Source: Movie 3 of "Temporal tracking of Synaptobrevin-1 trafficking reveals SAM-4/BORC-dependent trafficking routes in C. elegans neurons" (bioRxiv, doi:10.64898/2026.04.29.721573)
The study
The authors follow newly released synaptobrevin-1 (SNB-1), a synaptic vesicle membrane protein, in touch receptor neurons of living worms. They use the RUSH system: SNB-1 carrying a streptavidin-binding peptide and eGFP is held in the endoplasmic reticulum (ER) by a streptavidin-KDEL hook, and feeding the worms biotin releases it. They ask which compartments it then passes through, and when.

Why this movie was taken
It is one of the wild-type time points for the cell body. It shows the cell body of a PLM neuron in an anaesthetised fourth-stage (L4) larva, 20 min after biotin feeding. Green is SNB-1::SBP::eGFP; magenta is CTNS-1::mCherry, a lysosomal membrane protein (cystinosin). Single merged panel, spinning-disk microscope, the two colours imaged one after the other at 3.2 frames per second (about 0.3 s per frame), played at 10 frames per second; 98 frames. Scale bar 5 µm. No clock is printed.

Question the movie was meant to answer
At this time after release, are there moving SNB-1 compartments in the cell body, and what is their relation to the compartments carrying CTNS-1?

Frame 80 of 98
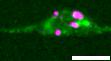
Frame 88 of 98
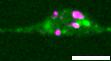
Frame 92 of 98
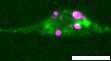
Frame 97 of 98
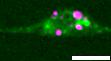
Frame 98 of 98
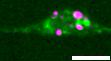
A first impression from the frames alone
Largest lysosome draws a CTNS-1 tail along the SNB-1-rich body; the tail becomes a bead on a thin waist. Seen: for most of the movie this lysosome is a stable egg shape. It becomes pear-shaped at about frames 84-89, has a narrow tail by 92, and by 97-98 has a rounder body with a pale bead next to the bright SNB-1 body. The sequence takes about 4 s and progresses in one direction, unlike the flicker elsewhere. Inference: lysosomal membrane is being sorted into a tubule or bud exactly where it touches a probable Golgi station. A lysosome-derived bead there could form, or meet, a compartment carrying both CTNS-1 and SNB-1. Known: worm touch neurons reform lysosomes through tubules that need dynamin (cited in the notes). Signal in the waist never reaches background, so fission is not shown. The mixed look of the bead may be overlap.

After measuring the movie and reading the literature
A lysosome draws out a small bead
In one worm touch neuron, the largest lysosome stretches one end into a tail, rounds up and shows a dimmer bead beside the synaptobrevin-rich body in the last seconds of the movie; a similar tail and bead in one cell filmed before synaptobrevin was released suggests ordinary lysosome behaviour, and separation of the bead is not shown.

Not shown, first: that the bead separates, that it is drawn from the lysosome's own membrane, that it carries SNB-1, or that a Golgi contact causes it. The clip ends too early, lysosomes are saturated in a single plane, and there is no Golgi marker. The test for SNB-1 at the bead was run and did not support it.

What is seen is one event in one cell. In the CTNS-1 channel the largest lysosome keeps block-mean aspect ratios of 1.43-1.51 for 83 frames, lengthens to 1.91 at frame 91, then rounds to 1.26. Where the bead appears, red signal rises from 270 +/- 59 to about 2,065 while the sum of body, lobe and bead stays the same. The main step takes two or three frames, after a slower shoulder. The left lysosomes and outer SNB-1 lobe stay put, but the second lysosome moves about 0.6 um in the same seconds, so the right-hand cluster rearranges rather than one organelle alone. The threshold joining bead to body never falls below 80, over a background of 1.

Tubulation is the best reading, about 55%: thin CTNS-1 lines appear elsewhere in this cell and in Fig. 1B. A small lysosome already docked to the large one could slide out and look much the same (about 28%). The bead's pale colour is not evidence for SNB-1. Green there rises weakly (z 2.4) but stays within its earlier range, green rises as much elsewhere, and colour is stored more coarsely than brightness.

The most useful comparison is Movie 2, one cell filmed before biotin. There a large lysosome also carries a tail that becomes a bead (waist 78-79, bead 96-98) and is lost by frame 41. SNB-1 is then held in the ER, and the tail points away from the bright green body. So, in that one cell, a tail and bead needed no released SNB-1. Movie 17 shows tails by eye only; the other three opened movies are too tightly cropped to judge.

The paper does not describe lysosome tubules or beads. It finds no moving SNB-1 vesicles with CTNS-1 at 20 min, which this event does not contradict. Touch-neuron lysosomal tubules that accumulate without dynamin or RME-8 are published. What is added is one wild-type example at about 0.3 s per frame.

Decisive next step: the original three-minute recording, to see whether the bead retracts or leaves; then unsaturated z-stacks with a Golgi marker.

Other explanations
(a) A smaller lysosome, already docked against the large one, slides out along the SNB-1 body: about 28%. For: the long-axis profile already dips slightly at frame 60 (244, then 250), a notch shows from about frame 80, the second lysosome moves too, and a conserved sum is equally predicted. Against: the lobe was near saturation while the bead peaks at about 130-155, so it must also defocus or thin; a joining line runs through frames 92-96. (b) Local rotation or z-shift of the right-hand cluster: about 12%. For: both right-hand lysosomes and the inner SNB-1 arm change together. Against: outer SNB-1 lobe moves under 0.7 px, left lysosomes steady. (c) Compression, cross-talk or halo artefact: about 3% for the bead itself (30 SD, persistent), but a likely reason for its pale mixed colour. Sub-cases of the main reading: true fission within this clip, under 10% (joining threshold never below 80 over a background of 1); bead also carrying SNB-1, not excluded: the weak green rise (z 2.4) is within its earlier range and not specific to the bead.

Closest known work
Nearest: PMC10002637 (opened at keyword passages): in C. elegans touch neurons, loss of RME-8 or dynamin gives grossly long LMP-1 lysosomal tubules, read as failed autolysosome reformation. Same: cell class and lysosomal tubules. Differs: mutant accumulation, mainly ALM, no SNB-1 release; in the passages read, no seconds-scale tail-to-bead event in wild type. PMC11081264 (opened at passages): PLM SV-lysosomes carry CTNS-1 with SNG-1, sorted by LRK-1 and AP-3. Same: neuron and marker. Differs: co-transport in the process, not lysosome shape in the soma. PMC10987540 (opened at passages): endosome buds at Golgi-endosome contacts. Differs: Rab14 early endosomes, not worm lysosomes. PMC8025234 and PMC10996798: search openings only, not opened. Left as new: one wild-type PLM example at about 0.3 s per frame next to an SNB-1-filled body; the process itself is known.

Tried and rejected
A first box sum fell from about 27,000 to 24,000 and looked like lost CTNS-1; that box included the top of the second lysosome, which moved down, and separate boxes removed the fall. Whole-cell drift and bleaching rejected as cause. A separate SNB-1 peak at the bead was sought by box mean, curvature and difference map: a weak, non-specific rise only. An automatic bead finder failed in several frames because the bead sits on the lysosome's shoulder; box sums and a connectivity threshold replaced it. A tail-length measure on the second lysosome failed to pick out the thin line visible at frames 1 and 40 in a check, so it is not used as evidence. Movie 2 bead-box sums are contaminated by the lysosome edge; the waist and bead profile was used instead. Summed signal of the second lysosome fell slightly (z -2.0), unexplained; its box does not follow its movement.

